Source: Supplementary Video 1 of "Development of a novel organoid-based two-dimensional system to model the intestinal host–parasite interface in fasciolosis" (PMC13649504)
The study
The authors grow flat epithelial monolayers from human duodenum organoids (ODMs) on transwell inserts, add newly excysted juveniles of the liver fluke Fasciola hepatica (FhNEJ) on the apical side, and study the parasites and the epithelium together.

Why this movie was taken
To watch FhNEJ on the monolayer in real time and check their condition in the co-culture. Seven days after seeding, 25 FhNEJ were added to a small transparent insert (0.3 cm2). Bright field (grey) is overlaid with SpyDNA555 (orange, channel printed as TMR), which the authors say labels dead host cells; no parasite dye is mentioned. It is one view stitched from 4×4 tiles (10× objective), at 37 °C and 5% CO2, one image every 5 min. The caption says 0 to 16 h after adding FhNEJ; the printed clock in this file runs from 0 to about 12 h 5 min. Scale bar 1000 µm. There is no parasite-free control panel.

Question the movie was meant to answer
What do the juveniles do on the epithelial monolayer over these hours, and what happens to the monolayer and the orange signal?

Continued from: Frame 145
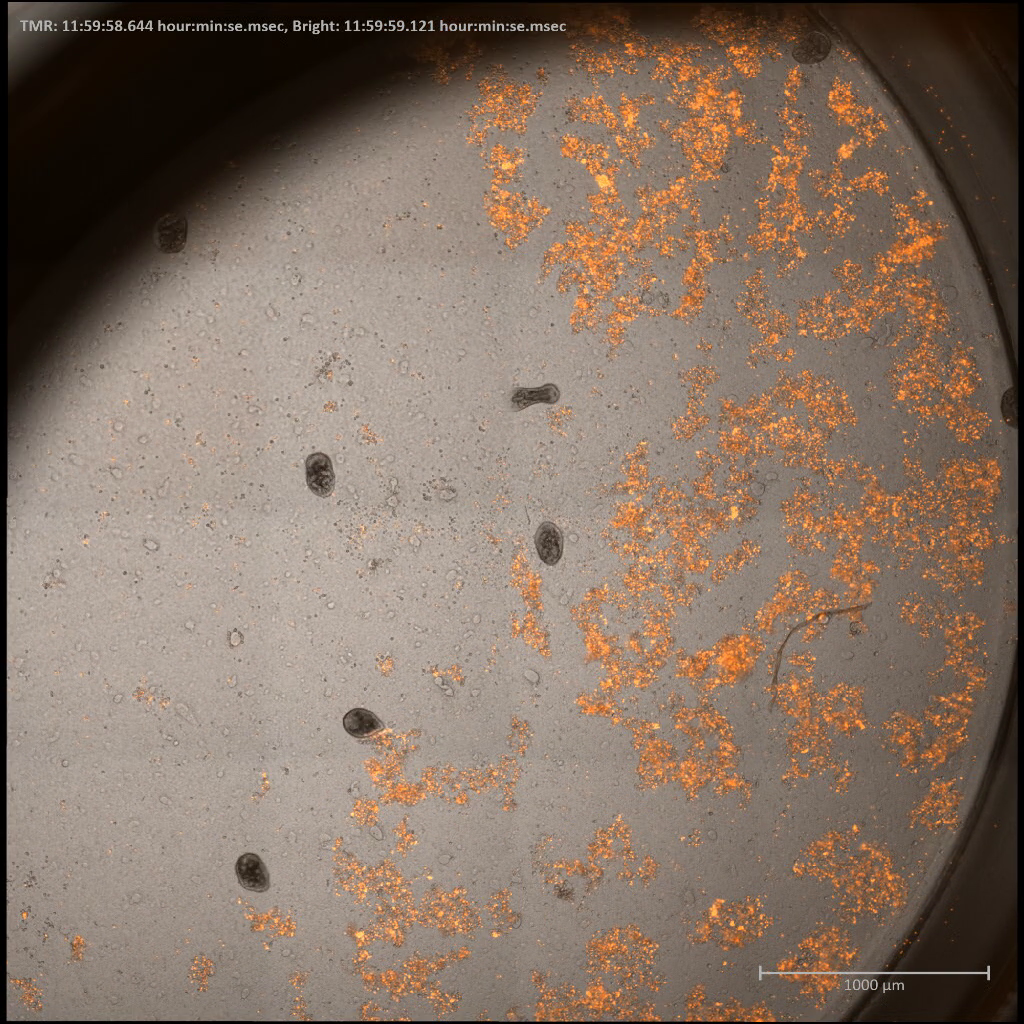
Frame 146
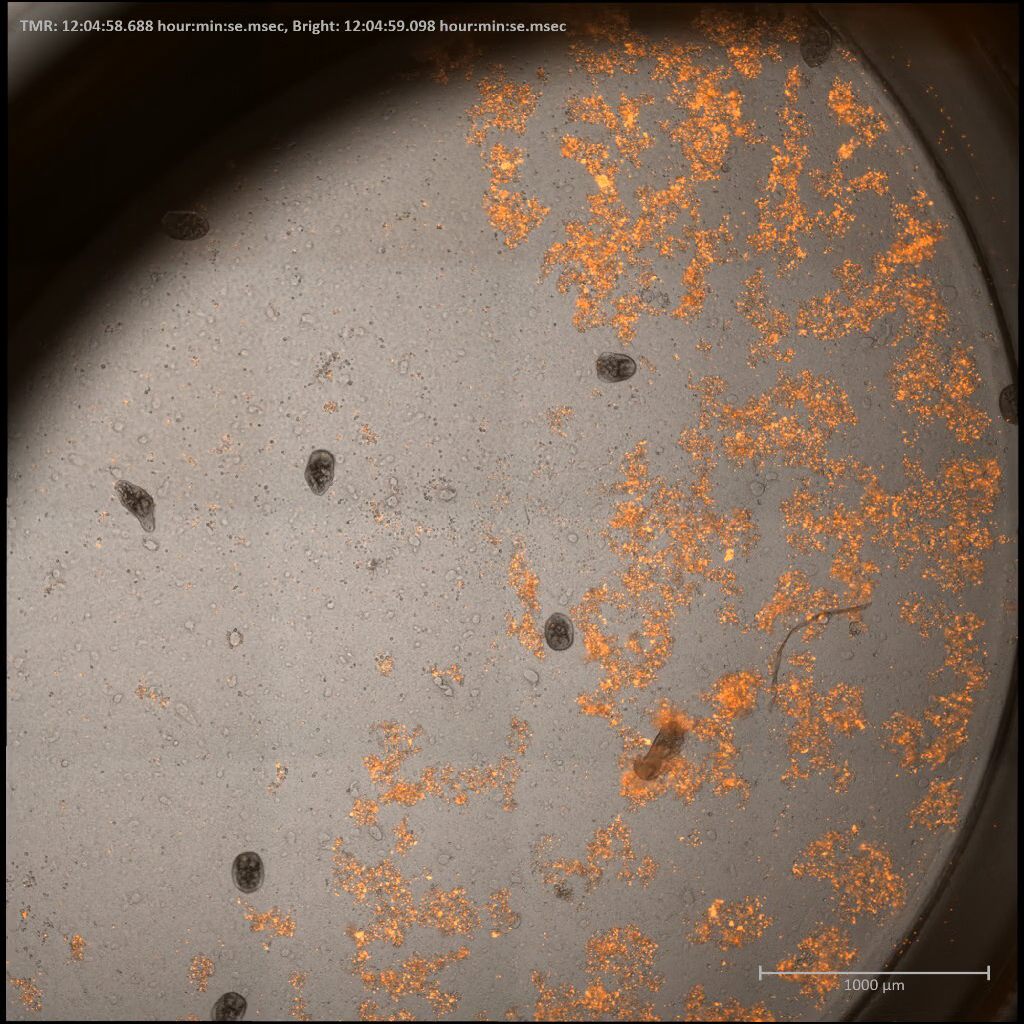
The juveniles are still crawling and ploughing at 12 h 05 min, when this file ends. A drawn-out worm, roughly 300 µm long, now lies inside an inner SpyDNA-positive patch. Blurred signal at both its ends and over part of its body suggests that it is heaping or lifting loose dead-cell material out of focus, as at 7 h, when the patch was sharp again five minutes later; dye uptake by the worm cannot be excluded. Nearby, a bright clump has shifted about 170 µm, probably pushed by a passing worm.

The waisted juvenile has probably resumed travel, since an oval lies about 350 µm away, while two parked worms barely moved and one near the wall has paused. Ten animals are visible, up from eight, so some earlier losses were probably excursions outside the view.

Many epithelial outlines hold their places, with no visible hole. Labelling rose by about 30% in the first four hours and has been nearly flat since, while dark granules on the central epithelium are now at least three times the starting number. The worms visibly redistribute debris more than they destroy epithelium, but without a parasite-free control or barrier measurement, granule origin, subtle injury and crossing remain untested.

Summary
Juvenile flukes crawl over a human duodenal epithelium using muscular shape changes, probably gripping with suckers, while the epithelium stays in place beneath a layer of loose dead-cell material. At 0 h, eleven oval juveniles are in view and extensive SpyDNA555-positive patches already lie toward the insert wall. Within the first hour the worms travel hundreds of micrometres between rests. By 2 h 30 min they have spread onto the open monolayer and carry patches long distances. Summed labelling climbs by about 30% in the first four hours, then levels off. From 4 to 8 h worms cut, merge and compact the material, while fine dark granules build up on the central epithelium. About ten worms occupy open epithelium at 9 h 35–40 min, then disperse. Worm shapes advance along the wall at 10 h 20–50 min and again at 11 h 50 min–12 h. At 12 h 05 min one drawn-out worm heaps or lifts a labelled patch. Many rounded epithelial outlines keep their arrangement throughout; their one shared shift, about 100 µm between 5 and 6 h, includes the insert wall, so the insert moved.

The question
The movie answers this partly. It clearly shows that visible juveniles stay motile for 12 h: shapes and positions differ at 0 h, 5 h 05 min, 7 h 50 min, 10 h 50 min and 12 h 05 min. The monolayer shows no visible hole, including where parked worms leave, as after 11 h 05 min. SpyDNA-positive material is mainly redistributed. Its early rise (labelled area about 18%) is partly brightening of patches that never moved, by roughly 15%, which fits continuing dye uptake; new death may add to it. The movie cannot exclude junction damage, slow death or crossing: it has no parasite-free control, barrier measurement or depth view, and worms enter and leave the field. The paper's second movie shows a fixed juvenile beneath a monolayer, so crossing happens in this system. Ten in view at the end is therefore not evidence of either loss or exclusion, and hours 12–16 are missing.

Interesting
First, dead-cell material moves as coherent strands and patches, and leaves lanes that stay open. Mucus or released DNA may bind it. Cohesion is well supported; its cause is a guess. Mucin staining, and mucolytic or DNase treatment, would test it.

Second, worm shapes twice advanced along the wall, about 3.5 mm in 30 min and 1.6 mm in 10 min. Touch-guided crawling might help a juvenile explore a boundary, but I am only moderately sure, because identity is inferred and the curved wall could trap worms. Faster tracking of marked worms in differently shaped inserts would test it.

Third, fine dark granules on the central epithelium increase steadily from about 4 h, to at least three times the starting number, and labelled specks there rise two- to threefold. Some granules gather around rounded outlines. The increase survives correction for brightness, though a focus change may add to it. It is only weakly linked to where worms were seen, so its cause is open: scattered debris, newly shed cells or worm excretions. Particle counts with parasite-free and killed-worm controls, plus caspase and epithelial markers, would separate these.

